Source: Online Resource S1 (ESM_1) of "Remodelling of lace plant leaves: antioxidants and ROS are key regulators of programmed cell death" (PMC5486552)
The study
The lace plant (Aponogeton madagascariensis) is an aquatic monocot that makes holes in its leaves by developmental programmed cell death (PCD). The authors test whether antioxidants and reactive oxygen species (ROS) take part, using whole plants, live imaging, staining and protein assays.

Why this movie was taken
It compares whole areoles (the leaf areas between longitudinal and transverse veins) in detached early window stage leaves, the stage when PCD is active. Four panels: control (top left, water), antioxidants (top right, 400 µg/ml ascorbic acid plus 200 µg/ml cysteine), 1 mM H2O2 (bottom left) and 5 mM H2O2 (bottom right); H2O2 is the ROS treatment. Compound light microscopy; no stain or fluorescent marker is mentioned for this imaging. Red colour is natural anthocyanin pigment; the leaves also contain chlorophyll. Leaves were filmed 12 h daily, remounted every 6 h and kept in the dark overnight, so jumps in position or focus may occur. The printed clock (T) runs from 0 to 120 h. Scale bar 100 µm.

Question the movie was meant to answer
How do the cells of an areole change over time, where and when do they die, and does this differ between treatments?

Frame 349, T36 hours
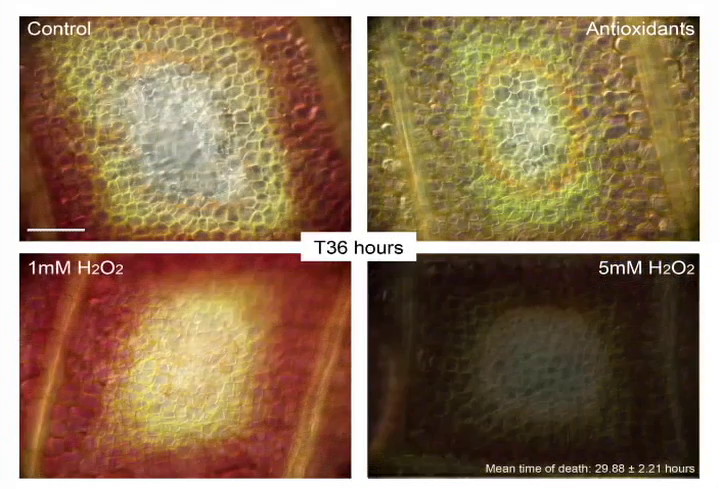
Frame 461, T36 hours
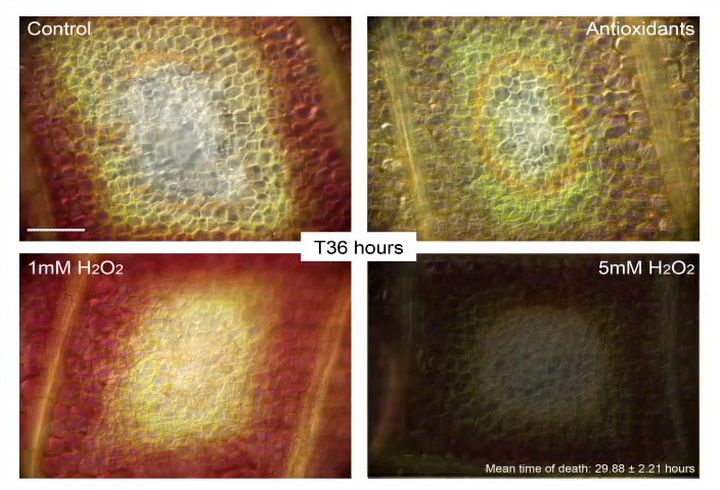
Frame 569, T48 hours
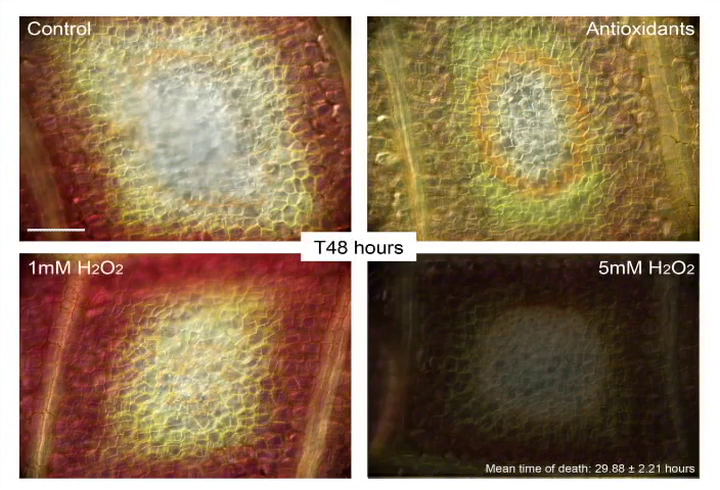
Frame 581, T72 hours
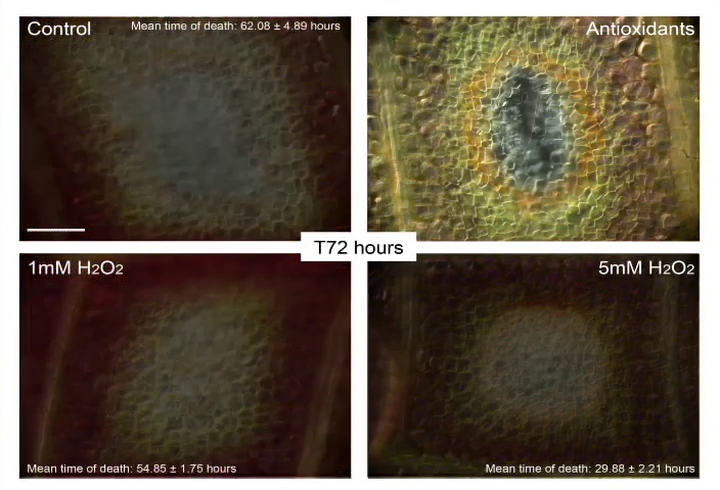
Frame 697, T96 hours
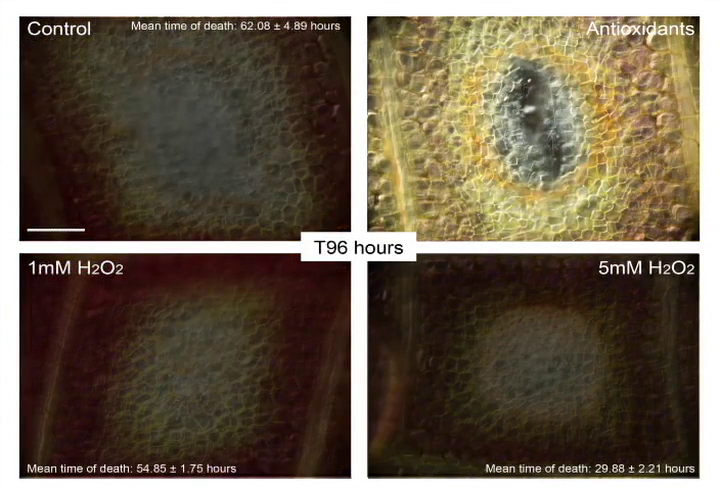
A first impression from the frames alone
Antioxidant-treated tissue builds the strongest orange-brown cellular rim at the death margin. Between T24 and T36 a closed elliptical ring of orange-brown cells appears around the pale core. It strengthens by T48 and stays traceable to T120. Scavengers should suppress phenolic oxidation, yet this rim is stronger than the control's, and the 1 mM areole shows none. Slower death may leave margin cells alive long enough to deposit phenolics, suberin or lignin precursors, or ascorbate and cysteine may themselves form brown products. In other lace plant work, cells at the finished perforation edge become suberised, so this could be an early stage of that edge. That link is a guess.

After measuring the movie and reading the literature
Closed brown ring around dying antioxidant-treated leaf patch
In the one antioxidant-treated lace plant patch filmed, a closed orange-brown ring of cells forms around the dying centre, while the one water control shows only broken arcs; the paper already reports this and says staining suggests that the ring contains suberin, a cork-like substance.

The tests that would settle the ring's chemistry and its cause (stains, spectra, ring counts in replicate leaves) cannot be run on these files, and one test I could run came out against part of the claim. In the magnified movie the control's arc is locally as strong as the antioxidant ring: a red-shifted peak on 8 and 10 of 15 rays at T36 and T48, against 5 and 7 of 15.

What is solid is completeness. In the one antioxidant areole, a closed band of orange-brown cells appears around the pale, dying centre between T24 and T36. A separate peak was present in 3 of 24 sectors at T24, all 24 at T36, T48 and T72, and 20 at T96 and T120. The one water control had 0, 7 and 5 at T24, T36 and T48. Across 36 core outlines the ranges stayed apart (13-24 against 2-9 at T36; 16-24 against 0-10 at T48). The 1 mM leaf shows no rim (0-1 of 10 rays at T36-T48 with the main centre). So "closed ring" is confirmed; "strongest" is confirmed only as completeness, in one areole per treatment.

The movie is a slideshow shown four times, and panels of dead leaves are dimmed copies, so nothing can be compared after T48. The second movie probably shows the same leaves (inference from the pairing in Fig. 4).

The pattern fits a protective border in which cells next to the dying centre deposit phenolic, suberin-like material. Its cellular form, and the arcs in water, argue against a precipitate from the medium. Retained carotenoid cannot be excluded from colour alone. The idea that slower death gives border cells more time is untested; the ring is complete before the control has died, so longer lifespan alone is not enough (inference).

The source paper reports the finding. Its Results describe a strong phenolic ring at about 36–48 h, more pronounced than in controls. Its Discussion says antioxidants appeared to promote it, that it was faint or incomplete in other groups, that Fluorol Yellow 088 suggests suberin (data not shown), and that it probably acts as the barrier seen in mature leaves. Fig. 4 shows it, and adds a different 5 mM leaf with a diffuse brown band at T48. The other figures do not plot it. Later RNA sequencing found the greatest number of highly expressed suberin genes in window-stage leaves.

What remains unpublished is a ring count per treatment, the stain images, and the separate effects of ascorbate and cysteine on the ring. Interest as a new finding is low.

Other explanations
1. Brown products of ascorbate or cysteine in the medium (about 7%). For: closed ring only in AO. Against: confined to a cell band; arcs of similar local strength occur in water; leaves rinsed every 6 h.
2. Retained carotenoid after chlorophyll loss (about 8%). For: orange hue beside bleaching tissue. Against: authors' suberin stain; bleaching neighbours do not turn orange. No spectra, so it may contribute.
3. Anthocyanin change (about 3%). Against: the zone was green at T24, with pale-green tissue outside the ring above and below.
4. Display, focus or white-balance artefact (about 2%) for the ring's existence. Against: measured against surroundings in the same frame, absent at T24, present in ESM_2 and Fig. 4.
5. Leaf-to-leaf variation or areole geometry rather than treatment (about 30% for the treatment difference). For: n=1 per treatment and ESM_2 local strength does not favour AO. Against: the authors report the difference as general, without counts.
6. Response to detachment or mounting: common to all leaves, may explain the control arcs; not testable here.

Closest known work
PMC5486552 (opened; the source paper): same ring, timing, control comparison and suberin reading. All that is left as new is my sector and ray count in one areole per treatment.
PMC8361799 (opened): window-stage leaves have high expression of the greatest number of suberin biosynthesis genes; supports early suberin, no antioxidant ring.
PMC3466136 (opened by keyword): lace plant cell-death sequence; passages found describe no ring.
PMC9934333 (opened, no match for suberin, phenolic or brown); PMC4302576 (opened, no relevant passage).
PMC11885807 (abstract opening only): suberin barrier around wounded potato leaf tissue, no antioxidants.
PMC10724629 (abstract opening only): ascorbate and cysteine reduce browning of cut potato, the expectation that makes this ring look surprising.
Gunawardena et al. 2007 is known here only through the source paper's citation.

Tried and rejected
A Lab hue threshold merged the ring with anthocyanin tissue and was dropped. An orange-pixel fraction in ESM_2 failed its control, scoring 0.29 in the control at T24 where no ring is visible; its T36 value (control 0.46, AO 0.15) ran against the claim and its T48 value (0.27, 0.48) for it, and neither is used. It was replaced by the ray test, which is near zero at T24 and in 1 mM, finds the visible arcs, and does not show AO as stronger. Greenness below the AO ring, to ask whether death crosses it, gave no answer because the flank changed in parallel. Sector counts for 1 mM and 5 mM are not used.

